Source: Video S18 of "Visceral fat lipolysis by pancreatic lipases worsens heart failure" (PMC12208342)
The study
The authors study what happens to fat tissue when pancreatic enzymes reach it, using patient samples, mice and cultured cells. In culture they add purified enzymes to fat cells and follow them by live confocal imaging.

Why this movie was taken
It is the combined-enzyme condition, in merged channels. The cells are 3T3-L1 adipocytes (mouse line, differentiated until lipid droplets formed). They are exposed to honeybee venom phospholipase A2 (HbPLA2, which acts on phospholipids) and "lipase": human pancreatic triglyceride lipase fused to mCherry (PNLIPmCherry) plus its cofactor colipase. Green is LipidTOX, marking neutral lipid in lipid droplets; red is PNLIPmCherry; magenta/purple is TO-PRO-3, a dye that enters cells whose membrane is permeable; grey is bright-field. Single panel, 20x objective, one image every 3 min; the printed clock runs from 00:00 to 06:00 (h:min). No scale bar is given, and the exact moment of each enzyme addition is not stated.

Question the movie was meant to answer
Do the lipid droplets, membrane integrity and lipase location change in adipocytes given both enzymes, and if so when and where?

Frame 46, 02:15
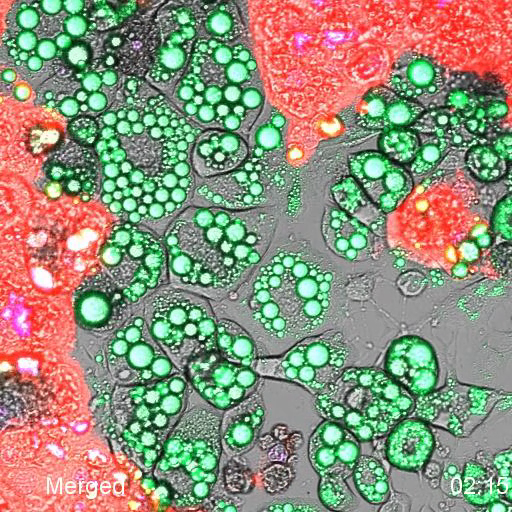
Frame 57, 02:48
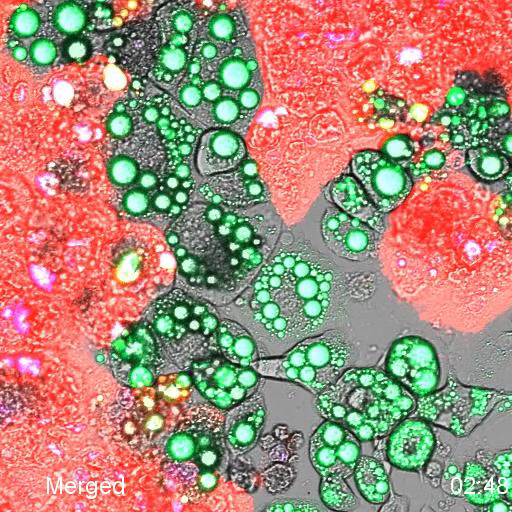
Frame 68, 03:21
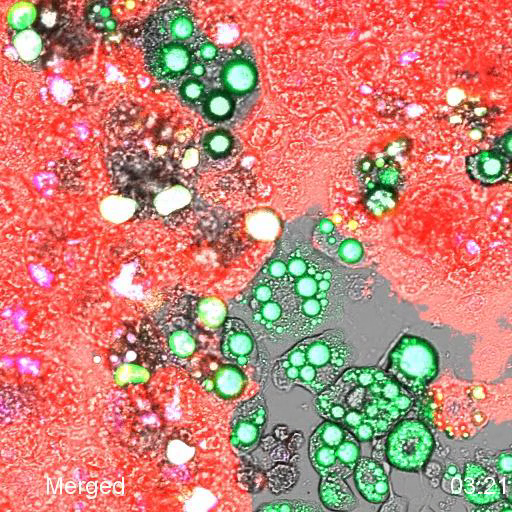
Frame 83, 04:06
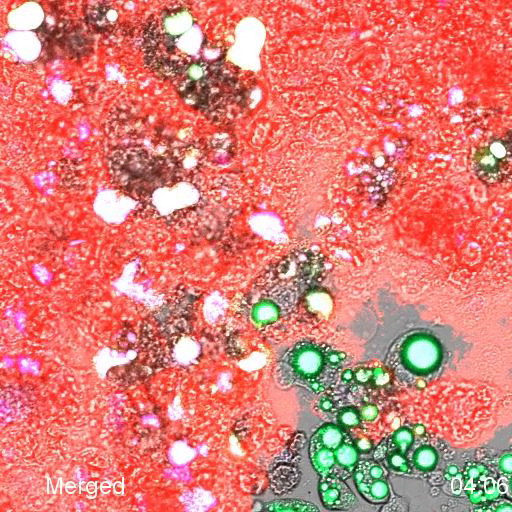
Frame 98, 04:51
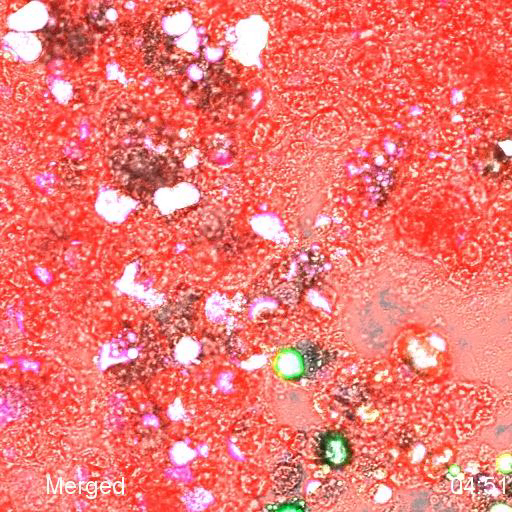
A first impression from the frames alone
Droplets fuse inside adipocytes that still exclude the lipase, ahead of the front. Seen: the ring cell goes from more than a dozen separate droplets (frame 66) to a few large ones (frames 73-76). The teardrop cell goes from about four main droplets to one (frames 69-73), and the largest adipocyte fuses to a single droplet by about frame 66-73. PNLIPmCherry is not visible among these droplets at the time. Cells far from the fronts keep separate droplets for hours in the same bath. Known: droplet phospholipids, especially phosphatidylcholine, and coat proteins prevent coalescence. Inference: a diffusible signal or lipid product from lysed neighbours, perhaps acting with HbPLA2 or an intracellular phospholipase, strips the monolayer before the lipase arrives. This would be a pre-lytic state of the fat cell, which the background does not describe.

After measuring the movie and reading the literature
Fat droplets can merge before the enzyme enters
In 7 of 11 measured fat cells near a spreading wave of cell death, the fat droplets merged into fewer, bigger ones before the fat-digesting enzyme filled the cell; what makes them merge was not tested.

Fat cells hold oil in separate droplets. Here they are given a phospholipase and a pancreatic lipase, and death spreads as a front. Do droplets merge before the lipase gets in?

First, what limits the claim. Of 13 hand-placed cells, 11 met a fusion criterion. Fusion came before lipase filled the cell in 7 of 11 and before dye in 6 of 11; in 4 of 11 it tied with or followed lipase. In 6 of 8 cells tested, the lipase zone was already inside the cell's ROI circle when droplets fused. No movie tests the cause.

The three cells named by the first reader do fuse. The ring cell keeps 16-19 droplets to frame 67, then falls to 7 by frame 72. The lipase-only movie, which shows signal hidden in the merged display, gives about 30 in droplet cores and 35 at rims when fusion starts, against 56-59 in the medium. Rims brighten at frames 72-73, midway through. Nuclear dye appears at frame 75-76 and lipase fills the ROI at frame 80. The biggest and teardrop cells fuse at about frames 60-65 and 72-73.

Fusion is local. In frames 40-60, merging-type loss per 9 min falls from 17% of droplets within 10 pixels of the lipase zone to 2-3% beyond 45 pixels. In frames 60-79 it is flat within 60 pixels and then drops. In the one cell tested, the front-facing side fused first.

In the movie without active lipase, cells admit dye yet droplet number and size stay steady, with rare pair mergers. Its label is uncertain, since it appears to share a field with the inactive-lipase figure. In the orlistat movie one cell beside lipase merges its main droplets at about frames 71-75, dye showing from about frame 74-75, and lipase later. Two neighbours of that front took dye without obvious merging.

I lean to a short-range lipase product such as fatty acid, about 50%. Lipase acting at the cell edge or below detection is nearly as plausible, 35%. Phospholipase in the bath is not sufficient by itself, on the one control available.

The paper describes lipase entry as the trigger and counts droplet loss; in the text, Figure 7 and Figure S17 I found no mention of merging. Drug-triggered fusion in these cells is known. What is left as new is fusion beside a necrotic front, often before cell-wide lipase. Albumin, added oleate and a droplet-coat marker would decide the cause.

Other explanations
1. Lipase at the cell edge, or inside below detection, acts directly: about 35%. For: contact in 6 of 8 cells at fusion; ring rim signal rises midway through fusion. Against: ring cores and rims are below medium at onset. Separating it from the leading reading needs catalytically dead lipase beside an active front, or albumin.
2. Mechanical rounding or crowding: about 7%. For: cells round and retract. Against: droplets in shrivelled control cells mostly stay unfused.
3. HbPLA2 alone: about 4%. Against: little field-wide fusion in mmc17 and the distance effect at one clock time. Caveat: cultures and clocks differ.
4. Focus, projection, segmentation or rising LipidTOX display: about 4%. For: raw droplet loss is 4-9% far from the front and 7-21% in the control, so the detector is noisy. Against: merging pairs are visible in bright-field as well as green.

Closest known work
PMC3009727 (opened by keyword passages) is nearest: 3T3-L1 droplets do not fuse at rest but fuse quickly with high-dose H-89, ML-7, SR 59230A or propranolol. Same: cell type, acute multi-droplet fusion, proposed biophysical action. Left as new: fusion next to a lipase-driven necrotic zone, and its timing before cell-wide lipase in 7 of 11 cells.
PMC12208342 (source, opened): lipase entry, dye uptake, LD loss; no mention of merging found.
Not opened, abstracts only: PMC12692553 (monolayer composition controls fusion in protein-free adiposomes), PMC10866454 (phosphatidylcholine supply prevents LD coalescence in tumour cells), PMC5407891 (LD fusion in live 3T3-L1).
Searches reached only open PMC titles and abstracts; the group's earlier fat necrosis paper (ref. 32) was not retrieved.

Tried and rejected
LoG counting failed on packed and large droplets, and first ROIs were offset by title bars; replaced by watershed counts on corrected ROIs, checked by overlay. The detector lags visible fusion in the teardrop (f81 vs f72-73). In 'left' and 'left2' larger droplets are visible by f36-38 and f50-53, before the detector call, but I keep the detector result and count both against. ROI dye and lipase onsets can be contaminated by neighbours: Lring's ROI dye call is f54 but its nucleus first exceeds 1 at about f62. Raw droplet-loss rates are noisy, and the control's exceed the main far field, so they were not used as evidence of absence; control absence rests on droplet number, radius and inspection. Low-range mCherry was compared only within f16-82 (display jumps).

